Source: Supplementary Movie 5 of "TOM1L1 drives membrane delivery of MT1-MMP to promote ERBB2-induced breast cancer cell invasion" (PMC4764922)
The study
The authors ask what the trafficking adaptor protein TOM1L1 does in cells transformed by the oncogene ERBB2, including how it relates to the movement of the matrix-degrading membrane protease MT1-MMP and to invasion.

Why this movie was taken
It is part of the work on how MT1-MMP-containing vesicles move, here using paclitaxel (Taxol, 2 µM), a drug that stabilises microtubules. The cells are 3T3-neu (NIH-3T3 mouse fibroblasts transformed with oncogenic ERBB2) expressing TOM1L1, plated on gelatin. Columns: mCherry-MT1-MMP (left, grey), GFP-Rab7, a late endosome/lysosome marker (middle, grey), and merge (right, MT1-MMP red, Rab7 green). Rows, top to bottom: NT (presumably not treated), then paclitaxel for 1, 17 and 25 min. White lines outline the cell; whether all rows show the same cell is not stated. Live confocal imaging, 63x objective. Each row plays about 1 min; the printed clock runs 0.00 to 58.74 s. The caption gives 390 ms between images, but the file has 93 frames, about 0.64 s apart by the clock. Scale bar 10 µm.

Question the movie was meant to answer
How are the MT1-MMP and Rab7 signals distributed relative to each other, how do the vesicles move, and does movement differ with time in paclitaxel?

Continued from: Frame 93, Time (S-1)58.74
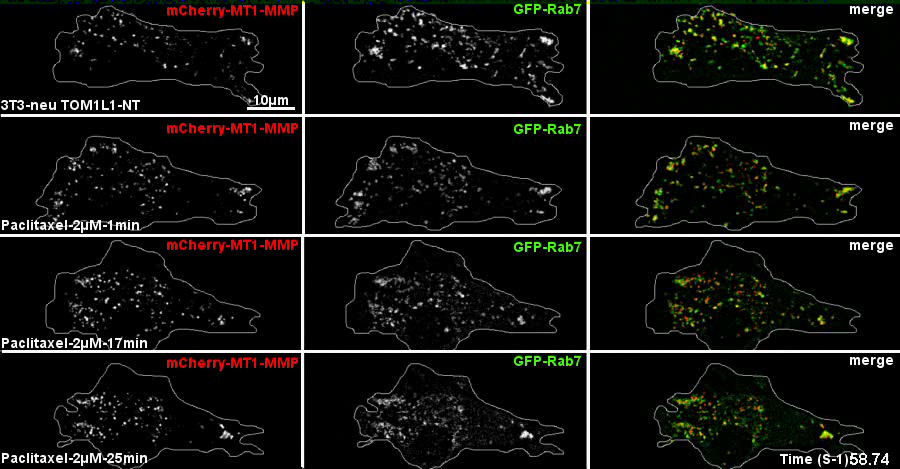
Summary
These ERBB2-transformed fibroblasts carry much of their MT1-MMP in Rab7-positive late endosomes, which motors probably move back and forth along unlabelled microtubules. At 0 s both markers share many puncta and cluster at the cell ends in all four rows. In the untreated cell, endosomes at the projection tip spread along its axis by about 16 s, shorten again by 23–29 s, loosen briefly at 48 s and regather by 53 s. At the opposite end, a branched cluster tightens between about 15 and 29 s, stays dense until about 40 s, then sheds lobes and is open by 53 s. A third group beside the projection strings out by 23 s and contracts by 48 s. In paclitaxel, changes are smaller and mostly local. At 1 min the tip cluster reshapes in place. At 17 min a punctum leaves the outer group of the extension and returns by about 19 s, and the inner group breaks up at 38–44 s. At 25 min an MT1-MMP-rich punctum approaches the tip cluster, touches it at about 33 s and comes away again at about 40–42 s. Pausing, tethering and brief motor pulls would explain this, though small focus shifts could contribute.

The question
The movie answers most of it for the cells shown. Colocalisation is strong but incomplete: about three-quarters or more of the brightest MT1-MMP signal lies on bright Rab7 in every row (84, 87, 78 and 73% from untreated to 25 min), alongside Rab7 endosomes with little MT1-MMP. The lower later values may reflect noisier Rab7. Movement falls with time in paclitaxel. MT1-MMP puncta shift by about 0.46 µm (root mean square over 5 s) untreated, then 0.34, 0.24 and 0.18 µm at 1, 17 and 25 min; runs longer than 1.5 µm number 12, 6, 3 and 2 among roughly similar numbers of tracked puncta. The pattern of both markers also persists longer in the same order. The drop from untreated to 17 min is clear, while 17 and 25 min overlap from region to region. Remaining runs still reach about 2 µm at 0.3–0.5 µm/s, so transport becomes rarer without full arrest. Each row is one cell, the untreated outline differs, and repeated illumination is not controlled for, so a drug effect is supported rather than proved. In the companion Movie 6, a TOM1L1-expressing cell rearranges its MT1-MMP faster than a mock cell, so paclitaxel may be suppressing the mobility associated with TOM1L1.

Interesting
First, the untreated cell's gathering sites hold and release endosomes independently: the opposite patch opens at 48–53 s while the projection tip regathers and the neighbouring lobe stays compact. This could mean local capture, perhaps near matrix contacts. Confidence is moderate, because local focus could contribute. Fast volumetric imaging with labelled microtubules and adhesions would test it.

Second, the MT1-MMP-rich punctum at 25 min touches the cluster for about 8 s and then separates, staying about a micrometre away. This may be reversible docking or a brief exchange of content rather than full fusion. Confidence is moderate for the separation and low for what was exchanged, given dim Rab7 and possible delay between channels. Simultaneous two-channel imaging with a content marker would help.

Third, movement is already lower at 1 min and lower still at 17 min, though motors keep some ability to run. Stabilised tracks might deprive endosomes of growing ends that capture cargo: in HeLa cells, recycling of the Met receptor needs the plus-end protein CLIP-170 and falls in paclitaxel (PMC6519375). Alternatively, protease-bearing endosomes might be held more tightly on the tracks, since Taxol increases MT1-MMP association with tubulin in breast cancer cells (PMC4951253). Confidence is low, as neither is reported here. Following the same cell before and after drug or vehicle, with plus ends labelled, would separate them from differences between cells.

